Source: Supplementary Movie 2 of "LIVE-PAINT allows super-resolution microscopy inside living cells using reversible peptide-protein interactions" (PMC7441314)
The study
The authors develop a labelling method for single-molecule imaging in living budding yeast (Saccharomyces cerevisiae). The protein of interest carries only a short peptide tag. A separately expressed binding partner, fused to a fluorescent protein, attaches to that peptide reversibly. The main fluorescent protein used is the green mNeonGreen.

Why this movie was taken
It tests another fluorescent protein, the orange-emitting mOrange, in place of mNeonGreen. mOrange is dimmer than mNeonGreen and, unlike it, is not known to blink by itself. One greyscale panel; bright signal is mOrange fluorescence. Imaging was by TIRF, which lights only about 200 nm into the sample, with 561 nm excitation at 50 W/cm2. The usual exposure in the study is 50 ms per frame, but the interval and playback speed of this file are not stated. The tagged protein and peptide pair are not stated for this movie; the main test protein in the study is the septin Cdc12p at the bud neck. There is a scale bar without a printed length (1 µm in the paper's figures; not confirmed here).

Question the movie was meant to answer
How does the mOrange signal behave over time, and where in the field does it appear?

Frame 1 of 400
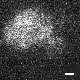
A budding yeast cell is making two partners: a protein carrying a short peptide tag, probably the septin Cdc12p though not stated for this movie, and a separate binding protein fused to mOrange. The fusion should diffuse through the cytoplasm, settle on a peptide for a time, then let go, so that a fresh copy can replace one that has bleached. A free copy crosses a diffraction-limited spot within milliseconds and smears into haze during a 50 ms exposure, whereas a bound copy on a slow-moving target stays put and can register as a spot. Septins form a collar at the neck between mother and bud, so bound copies would gather there if Cdc12p is the target. Because mOrange is not known to blink by itself, repeated flashes at one place would favour binding turnover, though they would not prove it.

At the start, many mOrange copies are fluorescent at once: haze fills a broad cell area, probably the mother, and continues more faintly into a smaller lobe that may be its bud, or a neighbour lying farther from the coverslip. No neck band or distinct bound molecule stands out; the fine grain also covers the cell-free background, so it is mostly noise. Unbound, unbleached fusion probably dominates and would hide single binding events.

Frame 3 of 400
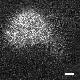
The cell still holds a large pool of fluorescent mOrange fusion near the coverslip, and nothing clearly changes over these three frames. The haze keeps its extent across the probable mother, while the smaller lobe looks slightly fainter, a difference too close to frame-to-frame flicker to call bleaching.

The bright grains rearrange from one frame to the next, and none convincingly holds its place through all three, so no bound copy can be identified. This fits mobile fusion plus photon noise, but does not exclude binding: a dim mOrange on its peptide could be lost in the haze.

The steady haze is also expected from the geometry. TIRF bleaches mainly copies in the thin layer by the coverslip, and free protein from deeper cytoplasm probably replaces them quickly, so the visible layer should fade only as the whole cell's supply is used up.

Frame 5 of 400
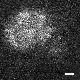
The mOrange fusion still fills the probable mother cell as a mobile pool, but that pool has begun to lose fluorescence. Her haze over background holds near its starting level through frame 4 and is about a fifth lower in frame 5, a drop several times larger than the usual flicker between frames. Bleaching outpacing resupply from deeper cytoplasm would do this; copies entering a dark state, or brief cytoplasmic movement, could add to it. The smaller lobe keeps its faint signal, so its apparent dip earlier was probably noise, and the lobe is a real compartment holding some fusion.

On the mother's side facing that lobe, a compact bright patch stands out for one frame and then loses its shape. A brief stay on a peptide could do this, but so could a chance overlap of diffusing copies and photon noise. One appearance cannot decide; returns to the same place after the free pool has dimmed would be better evidence of binding. For now, neither the site of the tagged protein nor the position of the bud neck can be read from the signal.

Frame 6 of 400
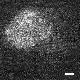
The mOrange fusion remains a mobile pool in the probable mother, already dimmer than at the start. The haze recovers slightly from frame 5, but it stays roughly 15 to 20% below frame 1, so the thinning was a real early loss with flicker on top. Free copies from deeper cytoplasm are probably replacing only part of what bleaches near the coverslip.

Within the mother, the brighter clusters break up and re-form elsewhere, as expected when unbound copies and photon noise set the pattern. One small patch at the mother's edge farthest from the lobe is bright in both frames. A copy held on a peptide could last that long, but two frames against this background are too few to tell binding from chance.

The lobe keeps a faint, spread-out signal, and the junction facing it shows no band. If the target is Cdc12p, any septin-bound copies at a neck there are not yet distinguishable from the free pool.

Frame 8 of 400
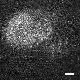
The mOrange fusion is still mostly a mobile pool, and its loss is now sustained: the mother's haze has stayed roughly a fifth below its starting level from frame 5 through frame 8. In frame 8 the thinning shows most along the edge farthest from the lobe's side of the junction. Bleaching outpacing resupply from deeper cytoplasm is the likely cause. The lobe has not dimmed measurably, perhaps because it lies higher above the coverslip, where the evanescent light is weaker.

The patch at the mother's far edge does not keep its shape, which weakens the case for a held copy there. On the edge nearer the lobe, clusters brighten in frame 7 and partly fade by frame 8. A patch also flashed on this side earlier, so binding there is possible, but the positions are too loosely matched to call it a return to one site.

The lobe keeps its signal, with a darker gap between it and the mother. Any neck there may curve up out of the TIRF layer, or hold too few bound copies to stand out in a single frame.

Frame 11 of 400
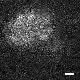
The mOrange fusion is becoming concentrated, relative to its surroundings, on the mother's cortex facing the lobe. Averaged over frames 1 to 11, a compact site where the mother's edge meets the lobe is about 1.3 times as bright as the cytoplasm just inside it, more than at other places along her edge, and a fainter second site lies about one scale bar farther along the same edge. A signal that adds up in one place while the cytoplasmic grain averages away is what copies held on a localised, tagged protein should give. The loose cluster on this edge in frames 9 to 11 coincides with the site nearest the lobe.

The free pool keeps fading. It fluctuates over frames 9 to 11, but by frame 11 the mother is about 30% below frame 1, so the thinning at frame 8 was real bleaching only partly made good.

In the lobe, a compact patch appears in frame 9, stays at nearly the same spot in frame 10, and has dispersed into faint haze by frame 11. A copy binding a peptide and then leaving or bleaching could explain it, as could chance.

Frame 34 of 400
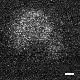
The mOrange fusion now marks two fixed sites on the mother's cortex facing the lobe, about one scale bar apart and lying across the mother-lobe axis. Averaged over frames 12 to 34, the site nearest the lobe is about 1.6 times as bright as the cytoplasm beside it and the second about 1.4 times, while no other place on her edge exceeds 1.0. This is how the two sides of a septin collar at a bud neck would look from the side; in other work a Cdc12-labelled ring is brighter at its edges than in the middle (PMC8620077). The target remains unconfirmed here.

Single frames show the sites unevenly, with compact patches near the lobe at 15, 19 and 30, a weaker streak at 26, and mostly diffuse signal at 23 and 34. These ups and downs are no larger than those of equally bright cytoplasm, so they need not be separate binding events.

The mother's free pool has fallen to about half its starting brightness by frame 34, as bleaching outruns resupply from deeper cytoplasm. The lobe has dimmed only slightly.

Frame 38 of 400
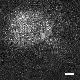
The mOrange fusion stays gathered at the two sites on the mother's cortex facing the lobe. The patch nearest the lobe is a compact spot in frame 36, a looser cluster in 37 and rounded in 38, and the cluster that recurs farther along this edge is the second site. Even four frames averaged together bring both out of the haze. Copies held on clustered tagged protein fit better than chance crowding, since the same two places keep collecting signal, although changes of shape from frame to frame are mostly photon noise.

The free pool rebounds over these frames, and the edge away from the lobe looks dense again by frame 38, but the mother is still more than a third dimmer than at frame 1. The rebound is a fluctuation, perhaps with some cytoplasm moving through the TIRF layer, on top of a continuing decline. The lobe weakens over frames 37 and 38, probably partly by bleaching, though its signal is faint.

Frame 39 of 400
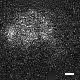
The mOrange fusion is redistributing within a mobile pool that remains well below its starting brightness. The mother's haze thins in the upper part of the cell that was dense one frame earlier, while a patch brightens on her outer flank, away from the lobe. A shift this quick in both directions suits diffusing copies, cytoplasmic movement and photon noise; slower bleaching continues underneath, leaving her a little over half as bright as at frame 1. The new patch is several times wider than a single molecule's image should be, so it is more likely a crowd of copies than one held on a peptide.

On the edge facing the lobe, the rounded patch of frame 38 loosens into a grainy cluster at nearly the same place, and signal also remains farther along that edge near the second site. The flank patch shows that crowding or a passing bright body can match the neck sites in one frame. Only the return to the same two places sets them apart. The lobe stays faint.

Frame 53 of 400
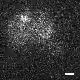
The mOrange fusion keeps its two sites on the mother's cortex facing the lobe. Averaged over this interval, the site nearest the lobe is about 1.8 times as bright as the cytoplasm beside it and the second about 1.4 times, against 1.1 at most elsewhere on her edge. In single frames the nearer one shows as a short bright streak at 41 and looser patches at 44, 48, 51 and 53, weakening at 46 when the second stays bright. Thicker cytoplasm in the TIRF layer would not make two compact spots on one edge, so bound copies, perhaps on a septin collar, fit better.

The flank patch from frame 39 is gone by frame 41. By contrast, a brighter patch about one scale bar wide appears at the mother's upper margin in frame 53. That is too broad for one stationary molecule; several copies gathering briefly, or a bright body moving during exposure, could produce it.

The mother's pool now averages a little over half its starting brightness. The lobe averages about two-thirds of its own, so its weakening was also a real, slower loss.

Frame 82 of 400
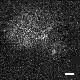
The mOrange fusion gathers most strongly so far at the cortical site nearest the lobe. Signal stands there in every frame sampled, as a patch at 58, loose spots at 63, patches at 67 and 72, a compact cluster at 77 and another at 82, and the interval's average is about 1.7 times the cytoplasm beside it. The second site is weaker than before. Several copies on clustered tagged protein, probably one side of a neck, fit better than one lasting bond.

The mother's haze falls further, to a little under half its starting brightness at 77 and 82, while this site holds its signal. Cytoplasm merely lying closer to the coverslip would fade in step with the pool. Bound copies being renewed faster than they bleach would explain the difference, although turnover itself is not seen.

The frame 53 patch at the upper margin is gone by 58, so it was a brief gathering. In the lobe, a compact patch appears at 77, shows again around 80 and lies close by at 82, near the place where one flashed at frames 9 and 10. It may be copies bound there too, or a small body in the TIRF layer.

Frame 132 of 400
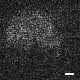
The mOrange fusion remains bound or concentrated at both sites on the mother's cortex facing the lobe, now about equally. Averaged over the interval each is about 1.4 to 1.5 times as bright as the cytoplasm beside it, because the site nearest the lobe has weakened and the second has gained. In single frames the nearer site is hard to tell from haze at 90, 99 and 107 and stands out at 115 within a band along the mother's lower edge. Those dips are within the noise of cytoplasm this bright, so they do not show all the copies leaving and returning.

The free pool brightens briefly around frames 95 to 103, probably as cytoplasm shifts in the TIRF layer, then resumes its fall. By 132 the mother is only about a third as bright as at frame 1. This is sustained bleaching, with resupply from deeper cytoplasm lagging behind it.

The lobe brightens at 90, then its compact patch at 99 lies closer to the mother and is lost by 107, arguing against a lasting fixed site in it. At 132, haze extends from the mother toward the lobe.

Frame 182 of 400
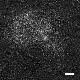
The mOrange fusion marks both sides of the probable neck clearly, now that the pool behind them has dimmed. Averaged over this interval, the two sites facing the lobe are each about 1.5 times as bright as the cytoplasm beside them, with a dimmer gap between, as a septin collar seen from the side would give. In single frames the one nearest the lobe is a compact spot at 157, broader at 165, then compact again at 174 and 182. At 157 the spot is close to the size expected of a single molecule's image, if the bar is 1 µm, so an individual bound copy is possible.

Different copies binding in turn to neighbouring peptides would fit, but these single-frame changes are no larger than the fluctuations of equally bright cytoplasm, so dwell times cannot be read. A brief spot also stands off the cortex on the lobe's side at 166 and 167, about two-thirds of a scale bar away, perhaps a copy or small body near the bud side of the neck.

The mother's pool has fallen to about a third of its starting brightness and the decline is slowing, as if bleaching and resupply were nearing balance. Autofluorescence may also set part of this floor.

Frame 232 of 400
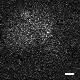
The mOrange fusion now fills in the stretch between its two cortical sites. Averaged over this interval, signal runs along the mother's edge facing the lobe as a bar joining both, with the middle brighter than any comparable place on her edge. A small spot at frame 207, a looser cluster nearer the lobe at 215, and signal close to the 207 position, weakly at 224 and brightest at 232, all lie along it. Copies spread over a septin collar crossing the TIRF layer would fit. The frame 182 spot and this one are therefore probably parts of one neck-spanning structure. At 232 the spot's width is near that of a single molecule's image if the bar is 1 µm, though noise could sharpen it.

Elsewhere, a bright patch flashes on the mother's lower flank at 201, and another sits at her upper margin from 227 to 229. Brief gatherings or small bodies can thus shine as strongly as the neck, but they do not return to one place.

A broad cluster deeper in the mother at 190 has dispersed by 199. Her pool holds near a third of its starting level, and the lobe near half of its own.

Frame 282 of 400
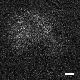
The mOrange fusion still lines the stretch of the mother's cortex facing the lobe, brightest at the site nearest the lobe. Single frames show only parts of it: signal lies at that site at 240 and 249, a looser patch at the second site at 257, both are occupied at 274, and a grainy cluster remains only at the second by 282. Averaged over the interval, however, a weak bar joins the two sites, about one scale bar apart, so the gaps are mostly a matter of too few photons per frame. Opposite sides of a septin collar with copies between them would fit, though the target is unconfirmed.

Comparable grains appear on the mother's opposite flank at 274 and 282, but these average away over the interval while the neck signal does not, which favours binding over chance crowding.

Her haze is somewhat denser from 240 to 257 than from 265 to 282. Both are only about a quarter to a third of the starting level, so these are small fluctuations on a pool already largely bleached. The lobe stays faint and fluctuating.

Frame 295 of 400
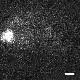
Copies of the mOrange fusion trace a short band on the mother's cortex facing the lobe, the clearest view yet of the neck-like structure. Two spots at frame 284 give way at 286 to a streak about one scale bar long, lying across the mother-lobe axis as a septin collar seen from the side would. A compact cluster then holds nearly the same place through 289, 291 and 293, between the two earlier sites and closer to the one nearest the lobe, with a faint tail along the streak's line, and loosens into haze by 295. Over these frames the middle of the band is as bright as its ends, as if copies now occupied the collar's near face. Several copies bound along clustered tagged protein fit better than chance grains, though the target remains unconfirmed.

At 295 an intense body about 1.2 scale bars wide appears across the mother's far edge, with nothing like it at 293. It saturates the image and is far too bright and broad for one bound mOrange, so it is probably an autofluorescent particle or protein aggregate entering the TIRF layer. The mother's pool and faint lobe show no clear change within these frames, both well below their starting levels.

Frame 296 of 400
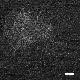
The intense body at the mother's far edge is gone one frame later, leaving only ordinary grain, so it was a brief visitor and not a lasting structure. Many mOrange copies would not be expected to bleach together in one frame at this modest excitation, and a large aggregate in crowded cytoplasm would probably drift away more slowly. I therefore now doubt the protein aggregate I suggested at frame 295. A fluorescent particle passing through the medium beside the cell fits better, although a camera or illumination artefact is possible. It says nothing about peptide binding.

The mother's mobile pool continues undisturbed at the low level it had before the flash. On the cortex facing the lobe, a small bright grain with a looser cluster nearby lies at the second neck site. Copies bound there could explain it, but one frame cannot separate them from noise.

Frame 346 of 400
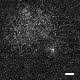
The clearest on-and-off signal so far appears inside the lobe, away from the probable neck. A compact spot stands at one place on the lobe's near side in frames 335 to 338, is missing at 339 and 340, returns at 341 and 342, is missing at 343, returns at 344, and is present again slightly displaced at 346. When on it is three to five times as bright as that place usually is, and each off frame falls back near the usual haze. Copies binding in turn at a fixed site in the bud would fit, as would one aggregate or vesicle moving in and out of the TIRF layer; its brightness favours several copies. It lies about 1.3 scale bars from the nearest neck site, so it is probably not bound to a septin collar there.

On the mother's cortex, the second neck site keeps its signal, seen at 313, 321 and 329 and strong in the interval's average, while the site nearest the lobe has weakened and the bar between them is no longer visible.

Broad patches also flash at the mother's upper margin, as at 307 and 332. Her pool stays low, at less than a third of its starting brightness.

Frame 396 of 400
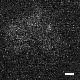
The mOrange fusion still marks the two neck sites at a low level, most clearly the second one, while the lobe's flickering spot is over. By frame 354 only a loose, faint patch lies near that spot's place, and afterwards the lobe holds diffuse haze. Bound copies leaving or bleaching would fit this loss, as would a small body drifting out of the TIRF layer.

On the mother's cortex facing the lobe, the fusion gathers as a broad patch at 371 and a small cluster at 396, with little to see in the other sampled frames. Averaged over the interval, though, both sites remain brighter than any other place on her edge, so binding there continues below what single frames can show. Gatherings on her lower flank away from the lobe, a bright cluster at 363 and a dense patch nearby at 379, do not persist in the same way and probably reflect crowded free copies or small bodies.

The mother's pool fluctuates at about a quarter to a third of its starting brightness, including the dip at 396. It has almost stopped falling, either because resupply now nearly balances bleaching or because autofluorescence sets a floor.

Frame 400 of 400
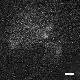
The mOrange fusion ends the movie with both neck sites marked. The small cluster seen at the second site in frame 396 stays there through 400, as a streak at 397 and looser grains afterwards. From 398 a second cluster appears about one scale bar away, at the site nearest the lobe, and by 400 signal partly links the two, roughly across the mother-lobe axis, much like the streak of 286. Several copies on clustered tagged protein would fit, perhaps two sides of a septin collar. Her opposite lower flank also brightens at 397, 398 and 400, so crowded free copies still contribute, but only the neck sites have held their place through the movie.

The mother's pool is left at about a quarter of its starting brightness, so the early loss was never made good; the dip at 396 was small against it. The lobe ends at about half of its own starting level, with a bright spot at 399 and then a diffuse patch deeper inside.

Neck signal that survives this much loss from the pool favours fresh copies replacing bleached ones, but no single binding cycle can be isolated at the neck.

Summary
The budding yeast cell makes a peptide-tagged protein and a separate mOrange-fused partner that should bind it reversibly, letting fresh copies replace bleached ones. In single frames most mOrange appears as a mobile pool, seen as grainy haze in the mother and fainter haze in a lobe that is probably her bud.

The pool fades from the start. Over background, the mother loses about a fifth by frames 5 to 8, is near half by 34 and a third by about 132, then levels off at roughly a quarter to a third. Brief rebounds, such as around 95 to 103, never restore it. The lobe fades more slowly, to about half.

The fusion also marks two fixed sites on the mother's cortex facing the lobe, about one scale bar apart across the mother-lobe axis. Averaging over frames shows them from the first 11 frames to the end, when most of the pool is gone, and from about 200 to 294 a bar joins them. They probably mark the bud neck.

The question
Over time, the mOrange signal falls quickly, then slowly, and persists at a low level. In space, it is a diffuse pool plus lasting enrichment at the two neck sites, typically 1.4 to 1.7 times as bright as the cytoplasm just inside them. Other places on the mother's edge reach about 1.0 to 1.1. Brief patches elsewhere, including an intense one-frame body at 295, can be as bright, but they do not keep to one place.

Discrete blinking at the neck is not resolved: its frame-to-frame changes are no larger than those of equally bright cytoplasm. The clearest on-and-off signal is a spot inside the lobe in frames 335 to 346. Since mOrange is not known to blink by itself, neck signal that lasts through bleaching favours binding turnover, without proving it.

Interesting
1. The paired sites look like the two sides of a septin collar. A Cdc12-labelled ring in other work is also brighter at its edges than in the middle (PMC8620077), and Cdc12p tagged with a binding peptide has been imaged at the bud neck this way (PMC7586915). Confidence is high that the sites are real and moderate that they are septin, since the target is unstated. A septin marker in another channel and a strain lacking the peptide would test it.

2. The neck's excess signal declines about in proportion to the free pool. Reversible binding would do this, because fewer fluorescent copies are left to bind. The septin collar itself is very stable in bleaching-recovery work (PMC8656427), so renewal there would more likely come from the exchanging label. Copies that never exchanged but bleached at a similar rate remain an alternative. Dark pauses of different lengths, or bleaching the neck alone and watching it recover, would separate these.

3. The lobe's spot switches on and off at one place about 1.3 scale bars from the nearest neck site. It may be repeated binding in the bud, or a small body moving in and out of the TIRF layer. Confidence in the flicker is high, in the cause low. Imaging at two penetration depths would help.

